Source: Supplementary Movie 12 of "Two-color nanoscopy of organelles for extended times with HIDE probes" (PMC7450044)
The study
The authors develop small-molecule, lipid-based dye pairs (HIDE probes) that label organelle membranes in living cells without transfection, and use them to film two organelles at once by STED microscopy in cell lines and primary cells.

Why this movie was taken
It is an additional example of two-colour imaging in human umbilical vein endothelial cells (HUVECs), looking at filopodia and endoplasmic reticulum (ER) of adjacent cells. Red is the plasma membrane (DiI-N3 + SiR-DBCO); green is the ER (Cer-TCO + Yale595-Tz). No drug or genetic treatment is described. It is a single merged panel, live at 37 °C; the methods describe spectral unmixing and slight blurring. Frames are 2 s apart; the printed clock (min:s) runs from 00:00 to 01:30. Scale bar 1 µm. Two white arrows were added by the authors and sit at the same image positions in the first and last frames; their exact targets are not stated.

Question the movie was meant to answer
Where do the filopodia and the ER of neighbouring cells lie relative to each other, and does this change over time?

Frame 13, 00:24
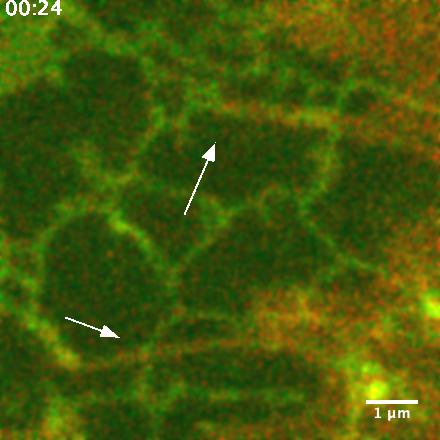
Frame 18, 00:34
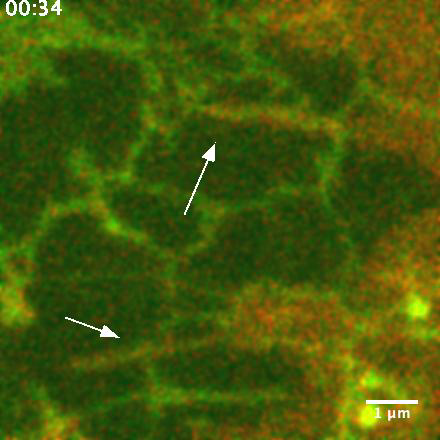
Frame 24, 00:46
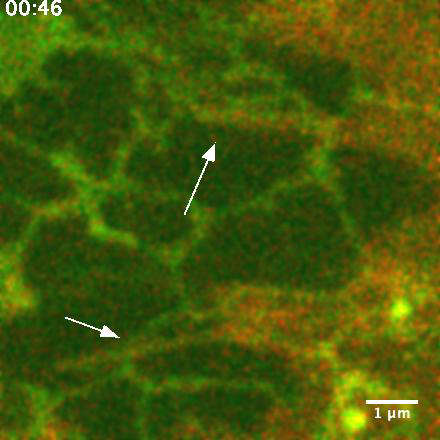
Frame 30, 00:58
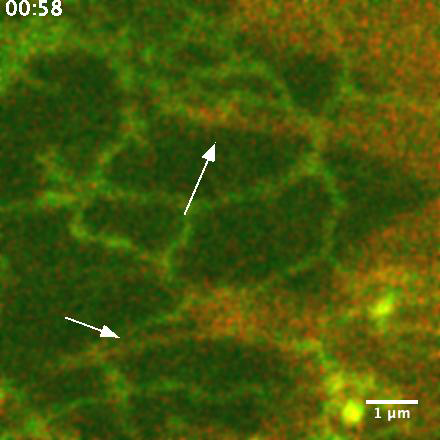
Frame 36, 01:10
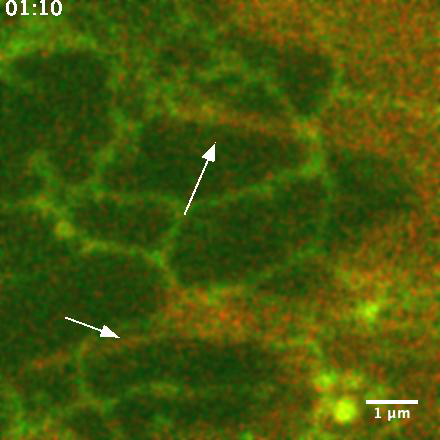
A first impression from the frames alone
The ER net stretches between a moving side and a held side, and its spanning tubule then fails. Frames: the small mesh's corner moves steadily in the direction the lower process advances, while the junction below the upper process's base hardly moves along that axis. By eye against the scale bar, the gap grows from about 1.9 µm at 00:18 to 2.4 µm at 00:46 and 2.9 µm at 01:24. The strand across it straightens, then breaks into a short stub by 01:30. Uniform stage drift cannot widen a gap between two ER nodes. Inference: the upper process's base acts as an anchor while the rest of the net is carried away, loading the tubule until it breaks or retracts. The notes treat net drift and strand loss separately. Known: ER tubules are under tension and junctions slide, so rupture after gradual stretch would be a mechanical route to network remodelling. Loss of focus remains an alternative.

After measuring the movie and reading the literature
Lengthening ER thread fades at one end
In one event in one living endothelial cell, the two ends of an endoplasmic reticulum thread drifted apart by almost half without the thread dimming, and then one end faded in the last seconds; the film cannot tell whether it broke, let go or left focus.

What would settle this cannot be run here: there is no z-stack, no frame after 01:30 and no perturbation. Cause and mechanism stay untested, and everything below concerns one strand in one movie.

The endoplasmic reticulum is a fluid net whose tubules pull on each other and whose junctions slide. The first reader proposed that one tubule was stretched between a moving corner and a held junction until it broke.

The widening is real. The distance between the two nodes rises from 1.94 ± 0.10 µm (frames 8-17) to 2.78 ± 0.10 µm (frames 38-43). The nodes move differently, so uniform drift cannot produce it: in frames 10-27 the corner moves 0.52 µm left while the junction keeps its x position.

A firm anchor fits less well. The junction moves 0.53 µm upward in that interval, and 0.36 µm left between frames 27 and 40. The gap is flat for 20 s, frames 27-37. Signal per cross-section is 216 ± 26 at 2.00 µm and 212 ± 18 at 2.64 µm, with no relation to length in frames 8-40 (Spearman -0.11, p=0.56). This is what a tubule fed by membrane from the net would give, though that is inference. Against it, frames 8-25 alone hint at dimming (-0.44, p=0.07), and the whole series is negative because of the last frames.

The end is ambiguous. From frame 38 the link to the process base weakens; the junction peak dims from 33 to 23 by frame 43, then splits. The strand's right end falls in steps to 6.1 in frame 46, near empty-mesh values, while the rest remains at 19-21. I first read the junction as recoiling before the strand failed. A check without hand-placed seeds does not support this: a weak peak remains near the old site. Link, junction and strand end dimming together could be disassembly or local focus loss. The neighbouring vertical strand staying visible argues for disassembly, but not conclusively.

Stretch followed by break was seen in 0 of 2 other HUVEC ER movies, by eye. One long tubule in Movie 10 was intact in 16 of 16 sampled frames.

The paper uses this movie only to count lasting filopodia-ER interactions: Supplementary Fig. 18 gives 4, against 1 with a flipped channel; Fig. 4 shows another field. Sliding, pinning and retraction are modelled in PMC11494354, and fission of elongating branches is shown in PMC6876568.

Verdict: gap growth confirmed; late loss of one end seen essentially in one frame; anchor, load and rupture not shown. A single example of known remodelling, of low interest.

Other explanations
1. Local loss of focus of the right end and junction, strand intact: about 25%. For: J (33 to about 20), link and strand end dim in the same 16 s; link signal partly returns in frames 44-46; two-frame average 45+46 leaves a faint line; single plane. Against: the adjacent vertical strand stays at 14-19 in frames 44-46, and the rest of the target is 19-21 in frame 46.
2. Stretch to rupture against a firm anchor (the reader's version): about 15%. For: greatest path length (3.0-3.1 µm, frames 41-42) just before failure; failure at the held end. Against: flat gap for 20 s (frames 27-37); J not fixed after frame 27; no lasting dimming with length before frame 38; base link weakens first. Whether a load existed is untested.
3. Uniform stage drift: excluded as cause of the gap growth, since A and J move differently. Shared leftward motion of other features (upper-left node -1.46, lower left -1.37, upper process -0.63 µm) means 'net carried away' is not separable from drift.
4. Reticulon-type fission of an elongating branch: untested; no local constriction with both ends snapping back was resolved.

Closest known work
Nearest: PMC6876568 (opened in passages). Reticulon over-expression gives fission of elongating ER branches in COS-7, and reticulon nanotubes pulled at 0.1 µm/s break after about 32 s and 3.2 µm. Same: failure of an elongating ER branch. Differs: there a local constriction and snapping of both ends were seen and reticulon was manipulated; here about 0.02 µm/s, nothing manipulated, fission not shown. Left as new: only one unmanipulated HUVEC example, with gap growth beside another cell's process.
PMC11494354 (opened in passages): ER as a constant-tension liquid network with sliding junctions, pinning and retraction; rupture not observed in its data. It already covers the favoured explanation.
PMC8355327 (opened in passages): uneven junction tension; tubule lengths mostly constant over 10 s with rare extension.
PMC6314542 and PMC5705721 were seen as search results only.

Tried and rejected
Withdrawn: 'the junction slips back before the strand fades'. The seedless peak list shows the junction peak splitting into several weaker ones, one still at x=300-306, so the jump depended on my seeds. Minimum-cost-path null reached mesh edges (95th percentile 22.6); replaced by parallel offsets. Template tracking locks onto edges in places; direction only. Whole-frame phase correlation disagreed between channels (4.9 and 23.2 px); not used. Movie 10 tubule length: refined ends hopped, 35-62 px, so no length claim; contrast stayed 31-42 with smoothed minimum at least 15 in 16 of 16 frames. The authors' arrow crosses the strand and was masked.

